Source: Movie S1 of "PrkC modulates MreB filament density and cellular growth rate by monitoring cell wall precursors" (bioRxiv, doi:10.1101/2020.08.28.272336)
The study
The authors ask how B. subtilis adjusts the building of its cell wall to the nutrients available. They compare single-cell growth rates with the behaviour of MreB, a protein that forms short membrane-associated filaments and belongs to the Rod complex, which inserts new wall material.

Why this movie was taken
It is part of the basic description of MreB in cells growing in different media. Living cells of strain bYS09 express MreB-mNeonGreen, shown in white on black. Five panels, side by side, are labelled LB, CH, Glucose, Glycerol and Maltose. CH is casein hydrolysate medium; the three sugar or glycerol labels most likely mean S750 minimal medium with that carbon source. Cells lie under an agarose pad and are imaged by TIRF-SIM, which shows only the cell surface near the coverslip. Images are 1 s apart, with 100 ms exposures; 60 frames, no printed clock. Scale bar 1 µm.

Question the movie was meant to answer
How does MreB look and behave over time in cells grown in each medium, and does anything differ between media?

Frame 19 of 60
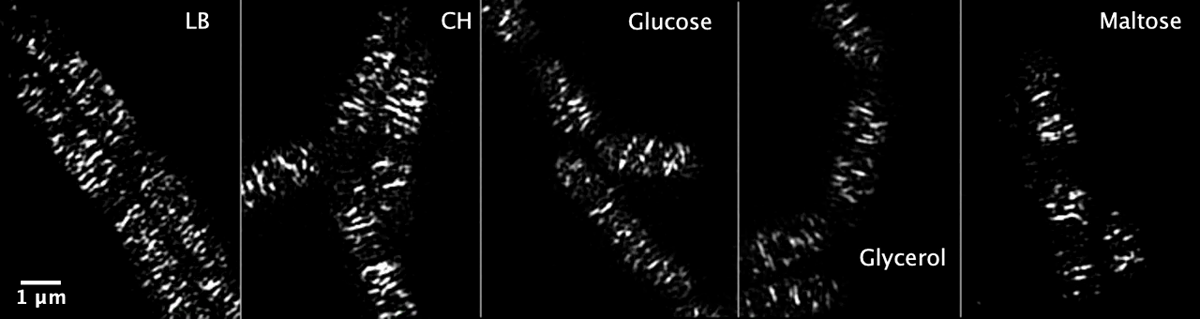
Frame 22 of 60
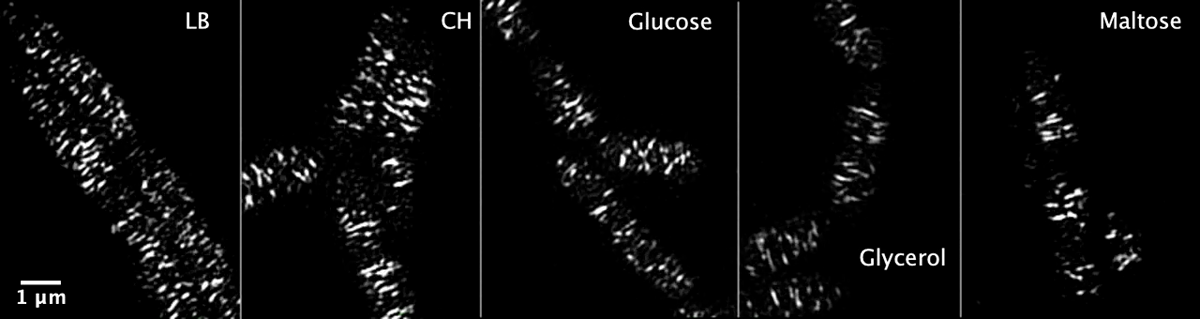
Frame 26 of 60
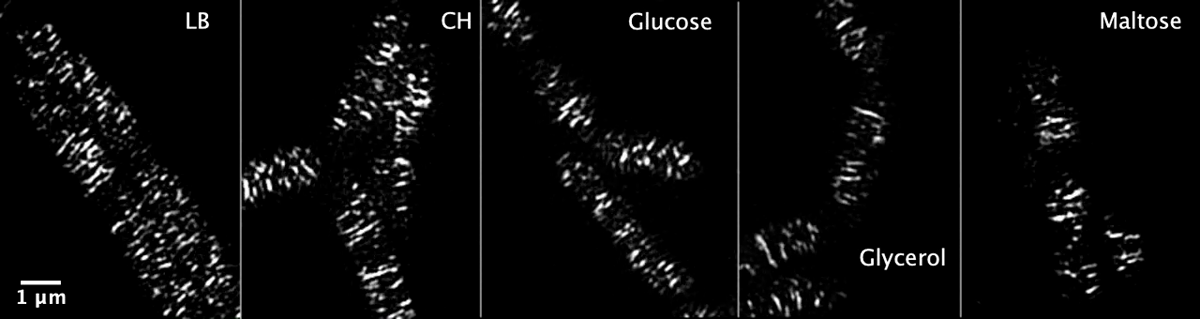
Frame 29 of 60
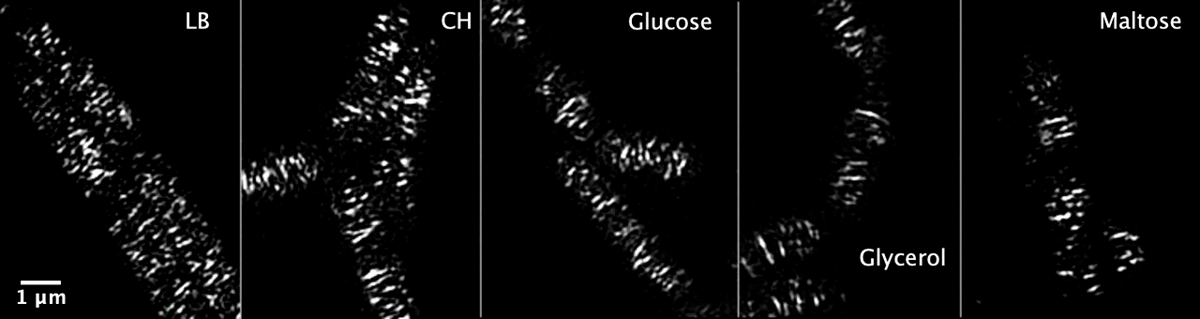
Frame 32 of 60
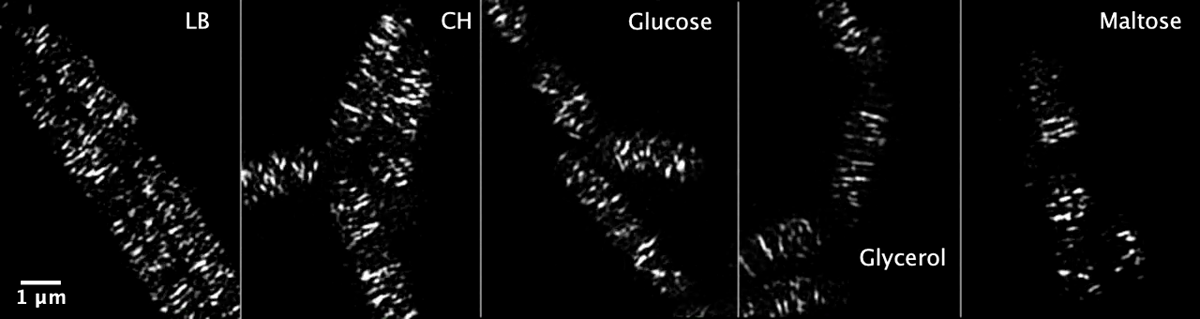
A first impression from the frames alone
Two Rod complexes run in step, stop one after the other, then rest beside moving neighbours. Seen: two bars slide together toward the outer flank at about 60-80 nm/s. The lower stops first, the upper later, and the lower stays put for some 16 s while bars within half a micrometre keep moving. Known: Rod motion needs wall synthesis, and pauses have been described in this species. Inference: the stop is local to each filament, because a cell-wide precursor shortage should also slow the neighbours. Loss of an active synthase or opposed synthases on one filament would fit. Both stopped near the flank, so a succession of filaments rounding the wall there could imitate one resting bar.

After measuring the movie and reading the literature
Wall-building filament stops while its neighbours keep moving
In one growing Bacillus cell a bar of MreB, part of the wall-building machine, slides across the cell, stops part-way to the edge and stays put for about 16 to 20 seconds while bars a third of a micrometre away keep moving both ways, which matches the pausing of single MreB complexes published in 2024.

MreB filaments in Bacillus subtilis are carried round the cell by the wall synthesis they guide, so a filament that stops suggests that synthesis by its complex has stopped or been balanced. The first reader saw two bars in one small cell in CH medium run together, stop in turn, and rest beside moving neighbours.

What cannot be tested comes first. No movie here shows a synthase together with MreB, or varies RodA, so the cause of the stop is unknown.

The event itself is there, in this one cell. The lower bar runs at about 65 nm/s, stops by frame 24 and holds its position to 12 nm for 16 s. From about frame 40-45 a newcomer overlaps it. The upper bar runs at 60 nm/s and stops about four seconds later, less cleanly. Three bars about 0.3 µm away ran at 60-74 nm/s during the rest or just before it, in both directions. A cell-wide shortage or a stage movement is therefore very unlikely.

Two details narrow the reading. The lower bar is probably composite: its front reaches the visible edge and fades while the rear stays, and its signal halves. The rest is half-way between midline and edge. Running in step needs no coupling.

The reader asked for sparse labelling. Movie 2 provides it in another strain: 6 of 28 mobile single-molecule tracks in LB and CH meet a run-then-rest rule, of which I find 4 convincing and 2 doubtful. The clearest runs at 35 nm/s, then stays for about 23 s. This shows that single MreB molecules do pause; it does not prove that this bar is one filament. Much other stillness is not evidence: 12 of 14 still tracks in CH sit at recurring spots, and only 4 of 31 CH rests and 11 of 47 LB rests in the main movie follow a visible run.

The source paper reports no pauses in the text searched or the five figures viewed, and its track filter would remove many of them. The phenomenon is nevertheless known: single-molecule tracking published in 2024 gives median pauses of 27 s, about 19% of time paused, and a RodA-dependent tug-of-war model (PMC11208587). An earlier study found pauses rare (PMC5467245).

One residue remains: three rests in a row along one cell. Over 12 cells such alignment is not clearly above chance (31 of 143 pairs, p=0.07).

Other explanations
1. Succession of filaments imitating one resting bar: about 10% for the lower bar, higher for the upper. For: composite bar, dense cell, mergers at f33-36 (middle bar) and f40-46 (lower bar). Against: no visible arrival on the lower bar's row f25-38; 12 nm position scatter; sparsely labelled single spots do the same in 4 convincing cases. The sparse movie is a different strain and cell, so it shows pausing is possible, not that this bar is one filament.
2. Projection or TIRF edge: about 5% for the lower bar. At half of the half-width a round cell foreshortens speed by about 15% (geometry, inference); other bars cross this x and reach about 410. 24% of 99 rests in 12 cells lie in the central third. Against me: rests are under-represented there relative to detections (24% against 35%, KS p=0.02, non-independent), and the clearest SM2 molecule rests about half-way from its cell's midline to the flank, beside a neighbour.
3. SIM, display or drift artefact: about 3%. No fixed pattern in the CH all-frame minimum, no frozen frames.
4. Cell-wide precursor shortage: about 1%; neighbours run at normal speed.
5. A shared wall obstacle: see novel_case.

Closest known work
NEAREST: PMC11208587 (opened by passages; Nat Commun 2024). Single-molecule MreB tracking round the whole B. subtilis circumference: 81% of time moving, the rest paused; median pause 27.0 s; speed 41 nm/s; 51% of processive events end in reversal or pausing; RodA level alters both; pause positions without obvious pattern. Same: species, protein, pause length, change attributed to the complex itself. Differs: imaging geometry. Left as new: only that three rests lie in a row in one cell (weak).
PMC5467245 (opened by passages; 2017): cites earlier reports of crossover, pause and reversal; under 2% pauses and arguably one reversal in 312 kymograph traces; constrained patches may be stalled or recruiting complexes. Its low rate disagrees with the 2024 paper.
PMC5854468 (opened by passages; 2018): says its analysis cannot report the immobile fraction.
PMC7468405: abstract opening only, not opened.

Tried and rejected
Coupling of the two bars: unnecessary, since a bar between them ran the opposite way at the time.
Edge-only pausing: not supported, but rests are slightly fewer in the central third.
Row alignment: p=0.07.
Shuffle control, real against shuffled rests: LB 44/8, CH 30/9, Glucose 32/17, Maltose 42/19; SM4 six usable panels 10-35 against 1-5; SM5 file 360/93. Repeats with another shuffle gave LB 47/12, CH 31/16, so the CH excess is only about two- to three-fold. Glycerol (36/23) and SM4 75 min (18/12) are not used: text or scale bar is probably detected (60-frame rests even when shuffled). Glucose and the SM5 file also had long shuffled rests (46, 60 frames).
A first SM2 rule counted 12 run-then-rest tracks (6 LB, 6 CH) but included reversal turning points; the stricter rule gave 6.
Automatic velocities of long tracks (5-13 nm/s median) favour slow bars and are not used. The windowed follower of the middle bar jumped between bars.

